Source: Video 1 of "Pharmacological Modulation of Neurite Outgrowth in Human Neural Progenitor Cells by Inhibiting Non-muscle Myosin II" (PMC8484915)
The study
The authors make neural progenitor cells (NPCs) from human pluripotent stem cells, grow them on different coatings, and test how inhibitors of non-muscle myosin II (blebbistatin and its derivatives), ROCK1 and JNK affect their processes, which they call neurites.

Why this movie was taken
It is one of a pair comparing vehicle (DMSO) with 10 µM para-nitroblebbistatin (NBS), a myosin II inhibitor. The caption lists Video 1 as DMSO, but the main text calls the treated movie blebbistatin, and the files might be swapped, so treat the treatment here as uncertain. Green is eGFP stably expressed by the cells, showing cell bodies and thin processes; it is not an activity sensor. Single panel, widefield, 10× objective, 37°C. Compounds were added 2 h after seeding; imaging every 15 min for 4 h (17 frames). The coating is probably poly-ornithine/laminin and the cells probably iPSC-derived, but neither is stated for this movie. No clock or scale bar.

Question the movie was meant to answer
How do the shape and processes of these cells change, if at all, over 4 h under this condition?

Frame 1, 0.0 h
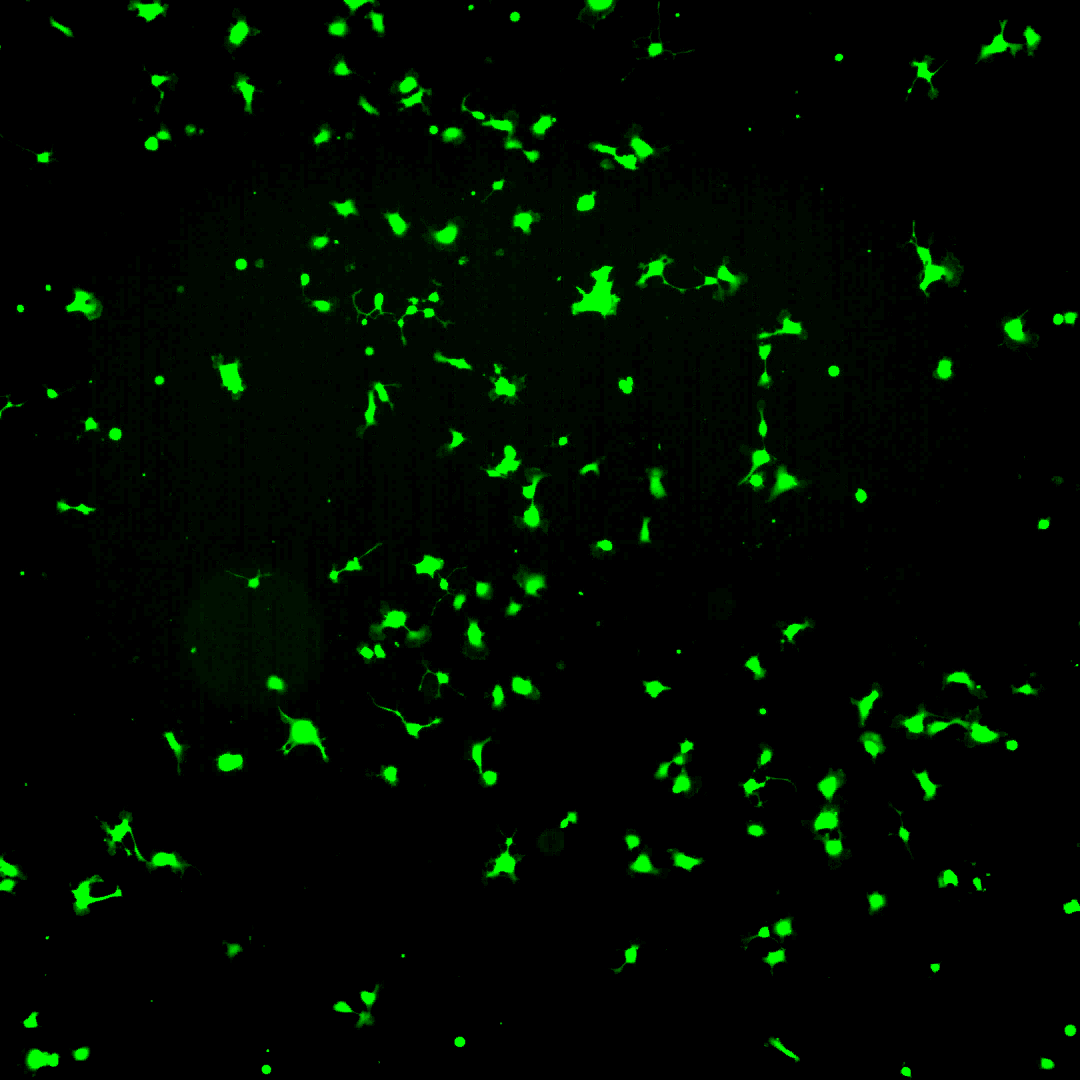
These are human neural progenitor cells about two hours after seeding, when integrins are probably engaging the coating (likely laminin) and each cell is converting adhesion into shape. In such cells Arp2/3-driven actin polymerisation pushes out flat lamellipodia, while microtubules enter and stabilise the extensions that become neurites. Non-muscle myosin II opposes this: its filaments, activated partly through ROCK, contract the cortex, draw actin rearward and retract weakly anchored processes, but they also help pull the cell body forward and detach its rear. The experiment asks whether shape changes when that contractility is intact (vehicle) or blocked (nitroblebbistatin); which one applies here is uncertain.

At the start the population is mixed and mostly at an early stage of spreading. Many cells have a compact body with a faint, ruffled skirt, which fits thin lamellipodia holding little cytosolic eGFP. Some remain small and round, either not yet attached or dying. A minority are already bipolar or carry slender, branched processes, and a few neighbours appear joined by them. Because these exist at or near compound addition, they may have grown since plating, so their presence alone says nothing about treatment. The informative readout will be whether compact cells now extend processes, and whether existing ones persist or retract.

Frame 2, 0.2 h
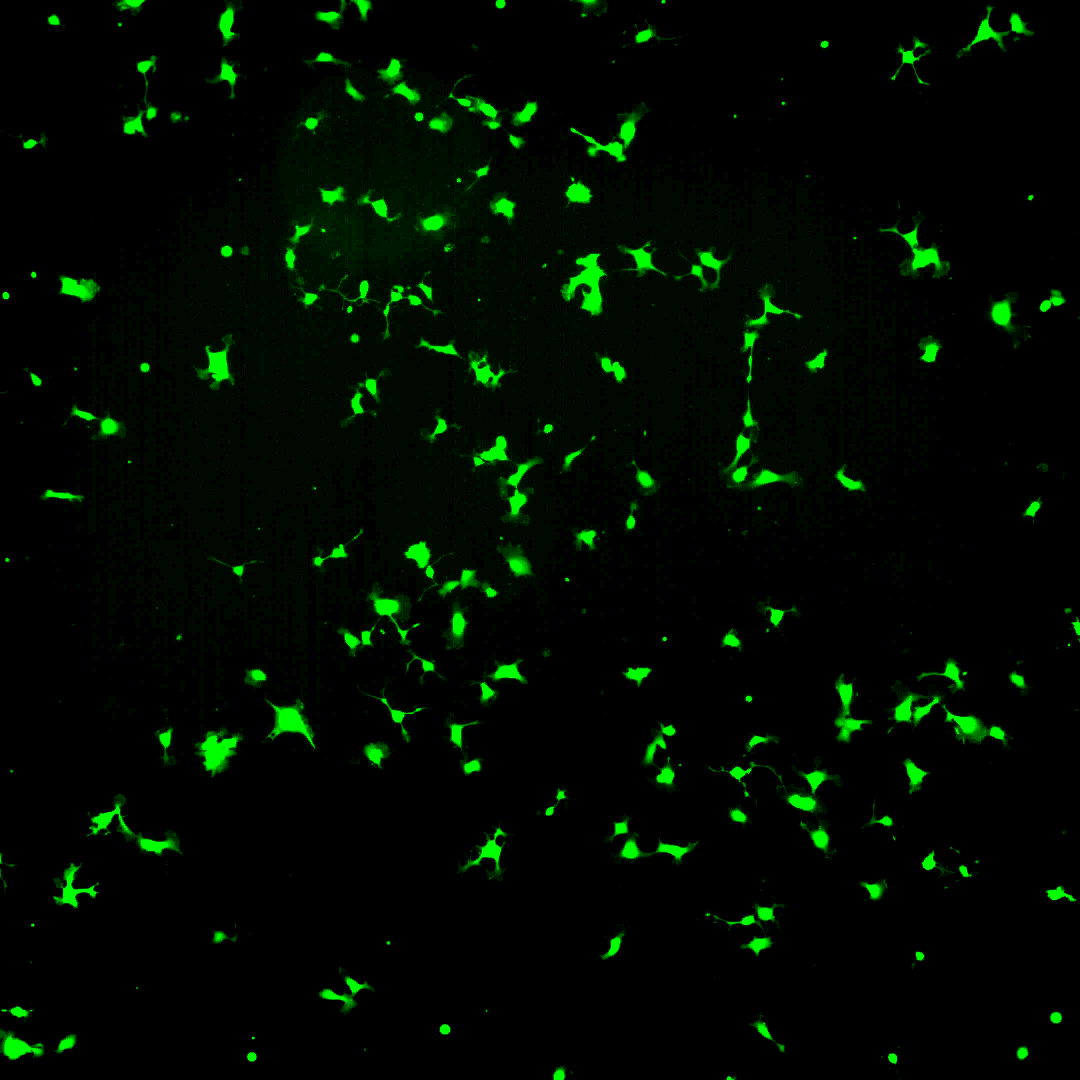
Within fifteen minutes, many progenitors go from compact to spread or branched, so protrusion is outpacing retraction across much of the population; process length per cell rises by roughly half. One compact clump near the lower left loosens into a broad, ragged mass, too large for a single cell, so it is probably an aggregate whose members are starting to spread apart. Several stellate cells show narrower arms with concave edges between them. Arp2/3-driven actin assembly probably advances the adherent tips while the membrane between them lags or withdraws. Some formerly round cells have flattened or elongated, so these were late attachers rather than dying; others remain spherical.

Growth is not uniform: a few slender processes visible at the start are now shorter, including those of a cell near the top, showing that some retraction still occurs. In the vertical chain of cells, a thin process now spans a former gap, suggesting contact. Reduced myosin II tension could produce this branching quickly, but ordinary spreading on an adhesive coating could too, so treatment stays undetermined. The shared displacement of all cells is stage drift, not migration.

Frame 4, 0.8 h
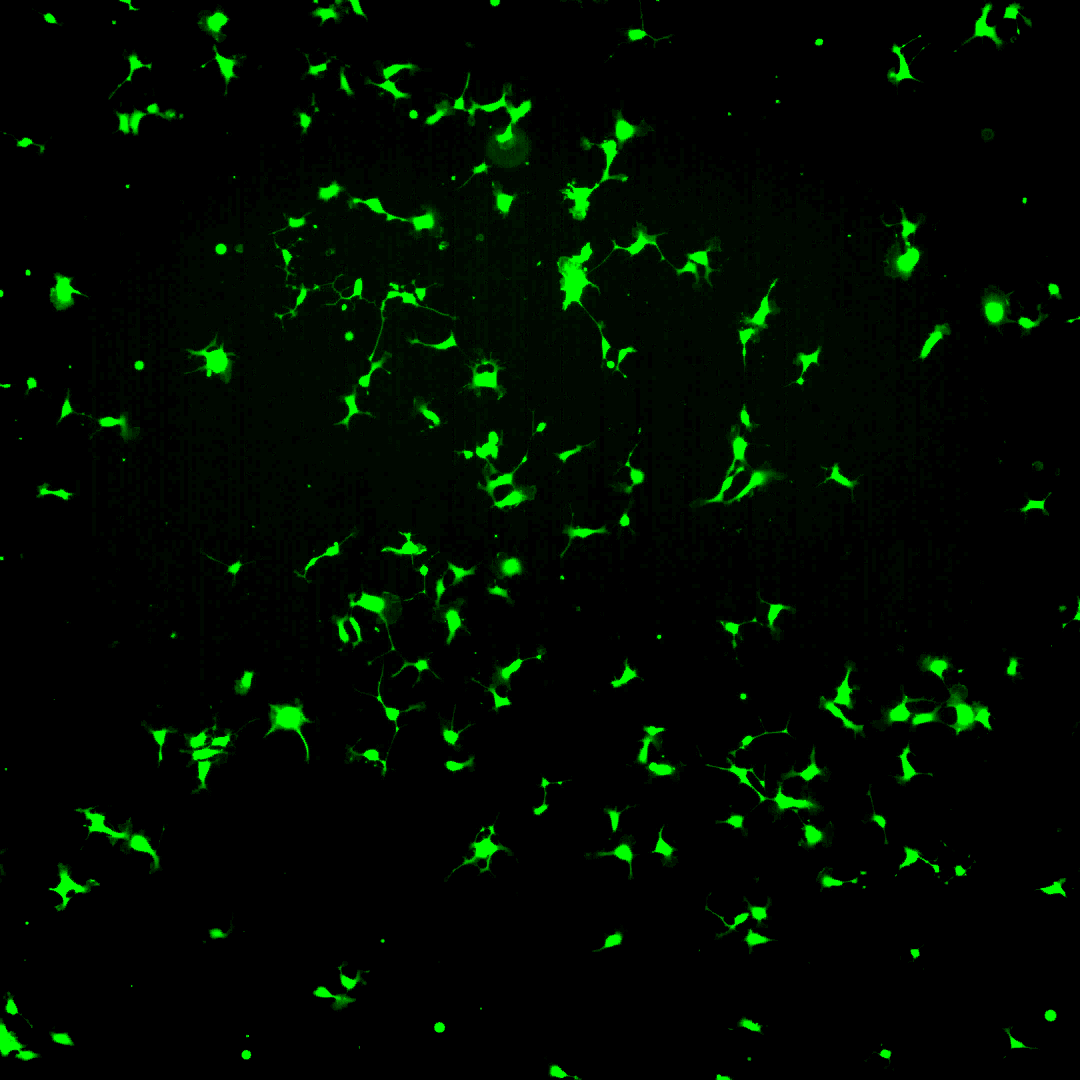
The progenitors are now trading broad, sheet-like spreading for polarised shapes and longer, thinner processes, while individual contacts keep turning over. In the upper middle of the field, a compact pair separates into tapered cells and is now joined to the neighbouring cluster by a slender strand. To its left, a process lengthens until it meets a cell below. Microtubules entering actin-rich protrusions probably consolidate them, though strands can also be drawn out as touching cells move apart.

Retraction continues too. The vertical chain breaks within about 15 minutes and its gap then widens, leaving a tapering tail above. In the touching pair at upper right, the lower cell compacts and swings its lamellipodium to the opposite side, while the upper cell keeps its thin arms, so rounding and process retention are decided cell by cell. A large polygonal cell draws in most of its corners but keeps one curved tail. Residual or intact myosin II could drive this, as could adhesion loss, so treatment remains unresolved. The loosened clump at lower left now resolves into several separate, narrow cells. Some spheres remain unspread.

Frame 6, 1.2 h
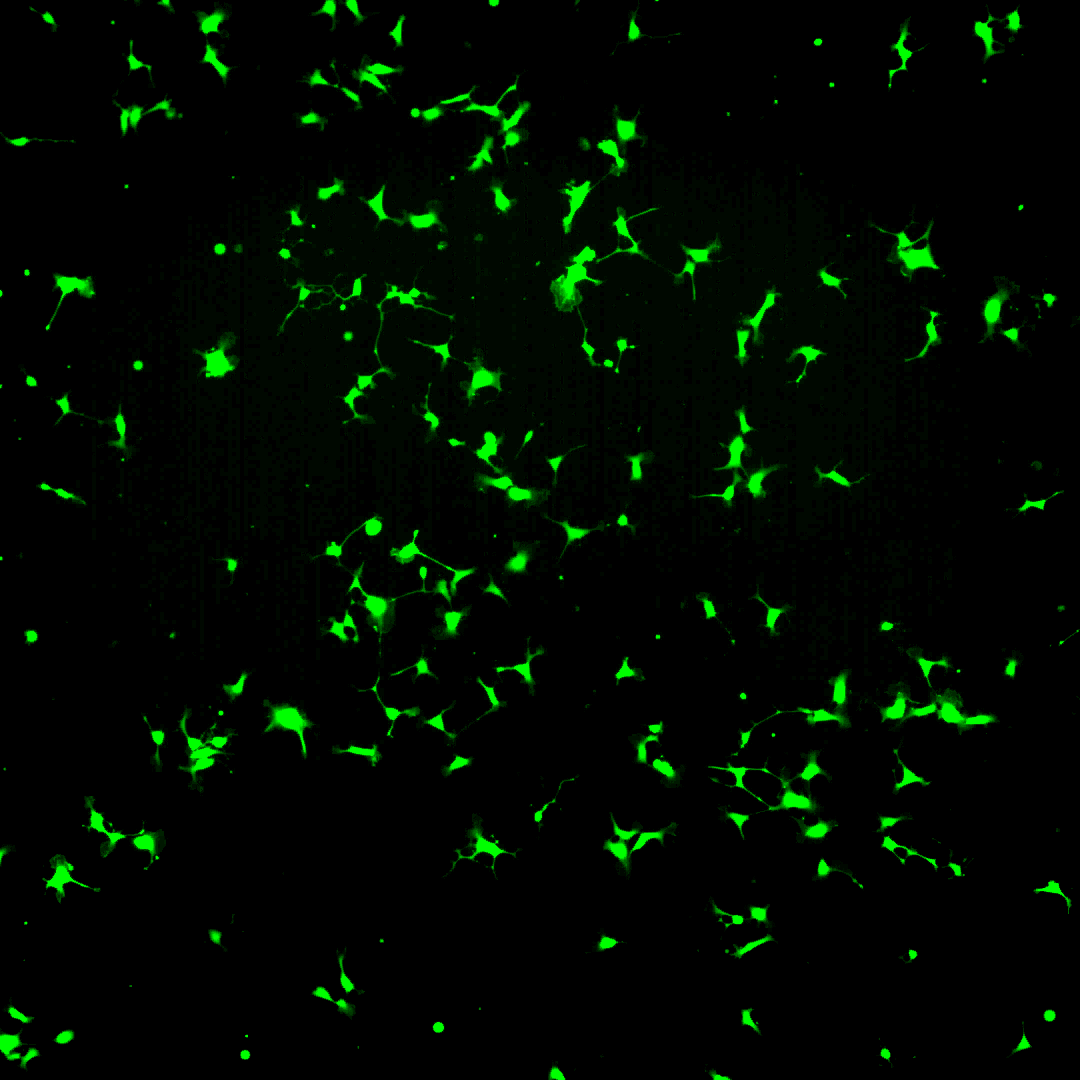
The progenitors are now coupling process growth to movement of the cell body. Of two touching cells right of centre, one parts from its neighbour, then its body shifts away and leaves a thin tail ending near its earlier position. At the left edge of the field, a compact, skirted cell spreads a broad lamella on one side and narrows to a long thin process on the other. That process may be an adherent rear being drawn out or a second protrusion. Tails like these are known in myosin II-inhibited cells, but strong laminin adhesion could also produce them.

Not every link is a drawn-out contact: left of centre, a straight process spans two cells that separate only slightly, so mostly growth explains it. Meanwhile a leftward process nearby and an upward one near the centre largely disappear, and a ruffled lamellipodium spreads from the upper-central cluster. Protrusion, retraction and body movement therefore coexist, leaving treatment unresolved. A smooth sphere now sits on a process left of centre where no cell body was 15 minutes earlier, so it has probably settled from the medium, as a floating cell hovered nearby at 1.0 h. Several older spheres still have not spread, so they may be nonviable.

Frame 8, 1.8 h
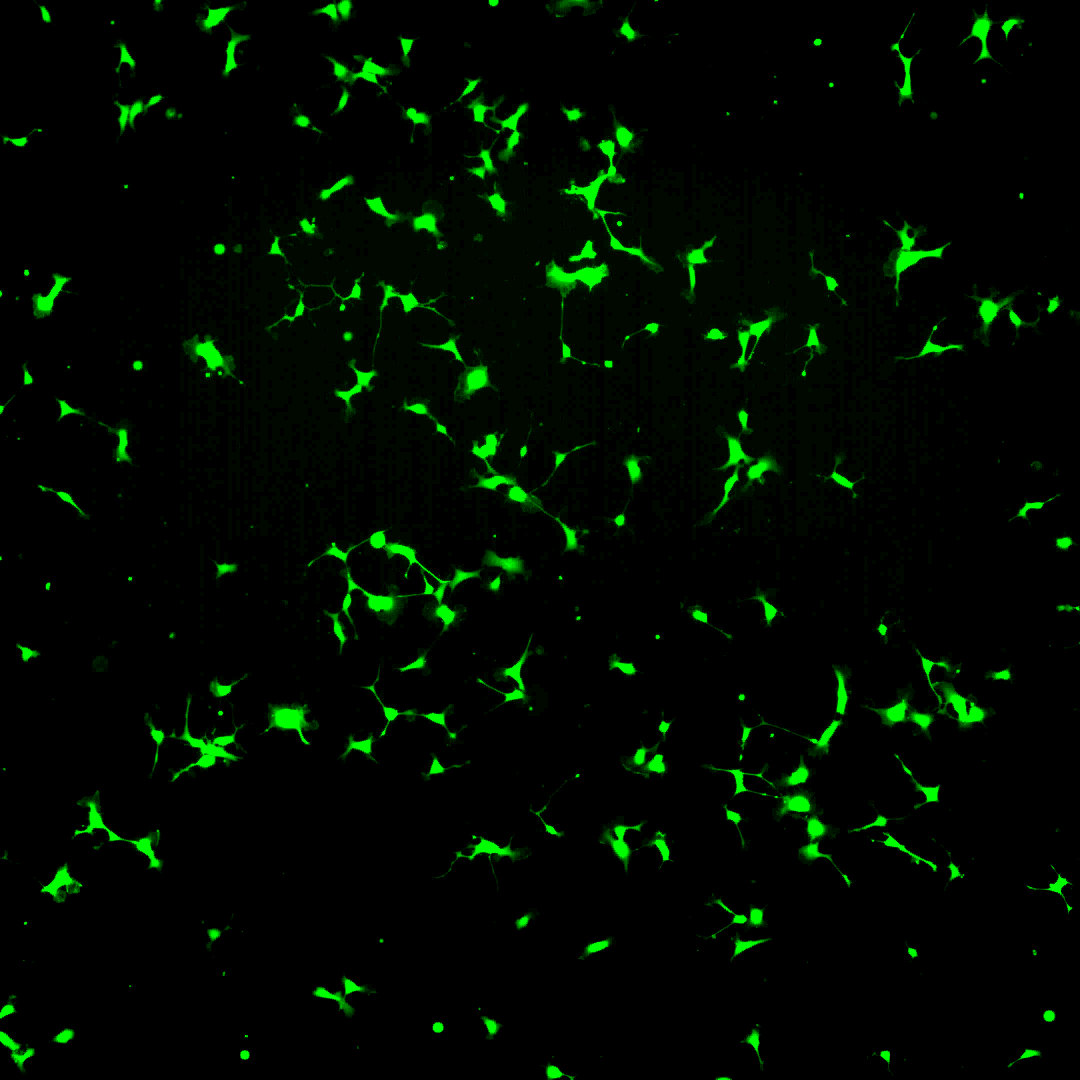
The progenitors are now building a more connected network, but its links remain provisional. Near the centre, a three-armed cell meets a neighbouring pair within 15 minutes, and the link thins while persisting. Another cell then extends a long process to the same pair, probably by microtubule-supported growth behind an actin-rich tip. Left of and below the centre, several cells now form a ring of contacts, with the settled sphere still caught on a process along its upper edge.

Elsewhere, contacts are exchanged: the branched upper-central cells lose their rightward strand and become joined to the cell above. In the cluster beside them, the ruffled lamellipodium switches side within 15 minutes, so actin protrusion is being redirected.

At the left edge, the cell's long process withdraws by 1.5 h, then its body moves out on that same side, so front and rear are interchangeable over this time. Right of centre, a process withdraws and a new extension follows. Such reversals weaken the case for persistent, unretracted tails, but residual myosin II or adhesion loss could also explain them, so treatment stays unresolved.

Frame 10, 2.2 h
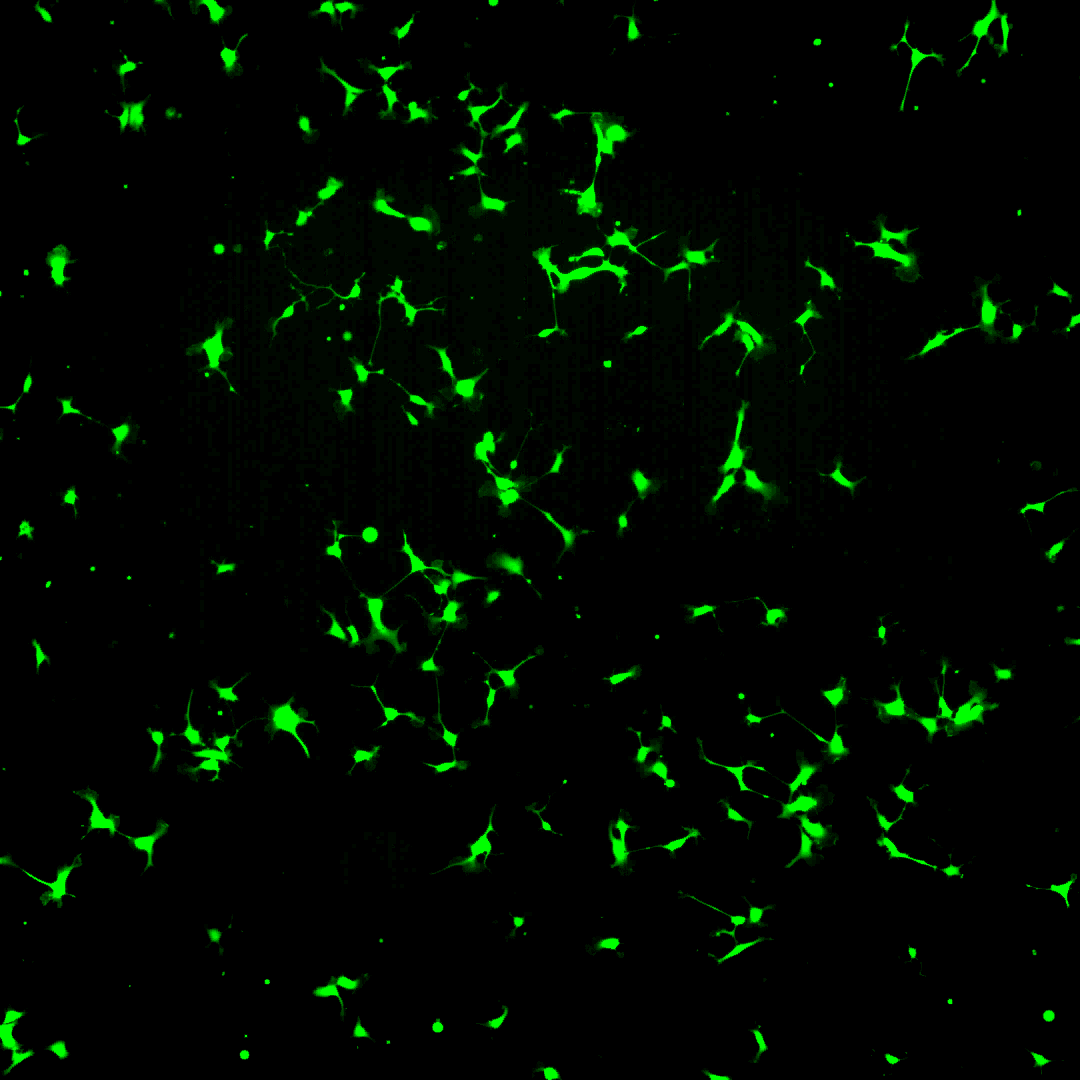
The progenitors keep remodelling their network by swapping partners rather than only adding links. In the upper centre, the tapered cell below the branched cell first touches the bright cluster beneath, then meets a neighbour on its right as its upper link fades. The cluster's downward strand shortens while the small cell at its end moves closer and loses its far process. That cell may be climbing the strand or being pulled by tension in it, and motion alone cannot separate these.

Retraction and regrowth alternate quickly. Right of centre, a group draws its lower arms in by 2.0 h and spreads again by 2.2 h, when the small cell just above it stretches into a spindle that merges with the group as a long upward extension. The lower-left skirted cell elongates, then reaches the field's edge, while a many-branched cell in the lower centre loses several of its arms.

The ring of contacts has opened. The smooth sphere on its edge still has not flattened and hangs from one neighbour by a short link; it landed there as a sphere, so it is not a ring cell rounding up for mitosis. Fast compaction of the group suggests some contractility, but does not identify the treatment.

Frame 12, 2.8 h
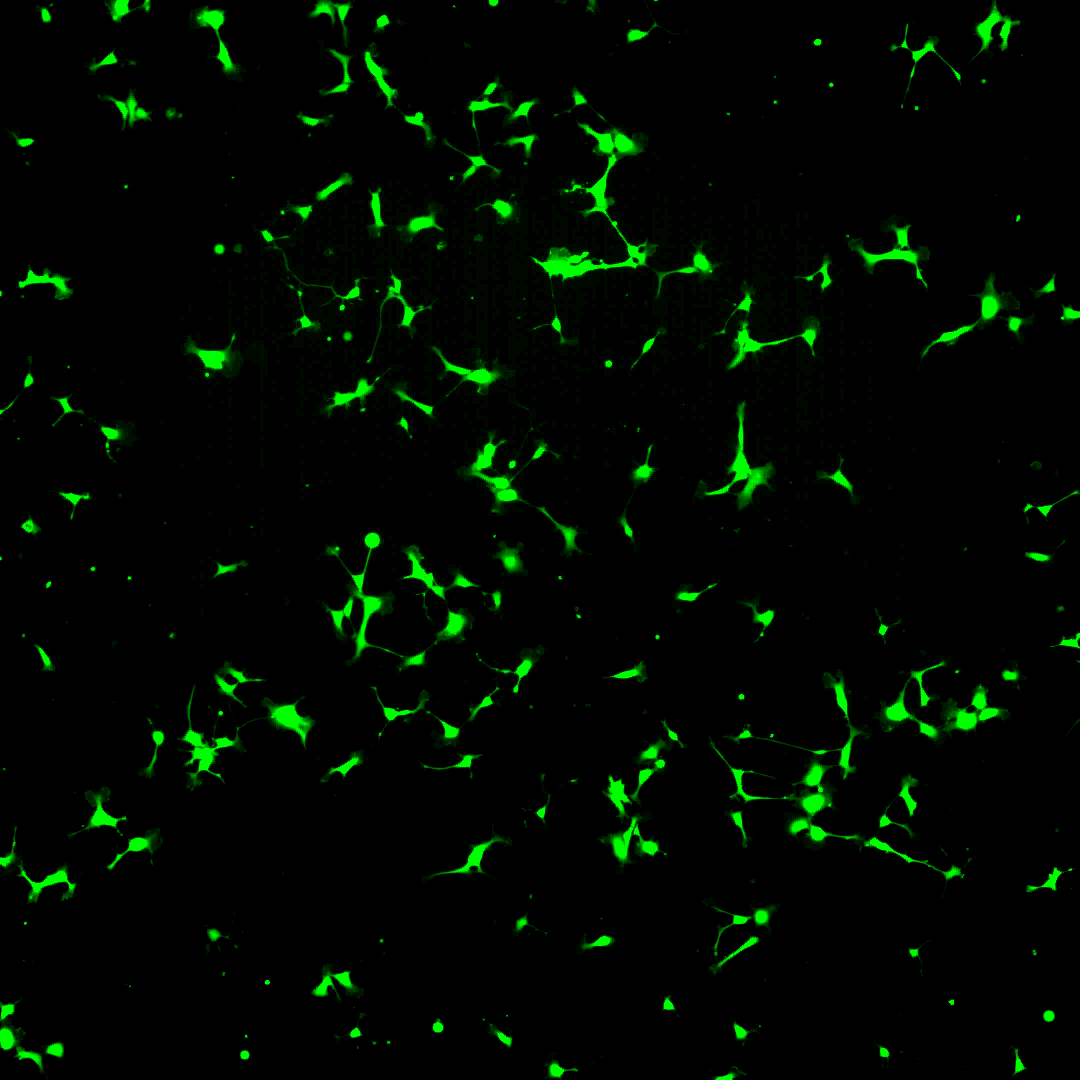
The progenitors keep a few long-lived processes while quickly exchanging shorter-lived contacts. Two thin processes left of centre persist throughout; one keeps its length after the cell near its tip moves away, so microtubules and adhesion, rather than pulling by that partner, probably maintain it. In the lower right, a cluster extends a process by 2.5 h that joins the neighbouring chain by 2.8 h. Right of centre, two groups become joined by a straight strand, while an arched link farther down is lost.

The settled sphere stays round and tethered. The cell holding it shifts downward and the straight strand swings with it, suggesting a weakly adherent passenger on a tensed link. Nearby, the ring partly re-forms through a new lower connection.

Below the newly joined groups, another group draws its lower arms together by 2.5 h, then spreads again. The small cell above it first bunches at the far end of a thin stalk, then becomes a slender extension with little distinct body, so its contents have probably drawn back toward the group. This suggests locally regulated contraction or adhesion, not uniform retraction, but treatment stays unresolved.

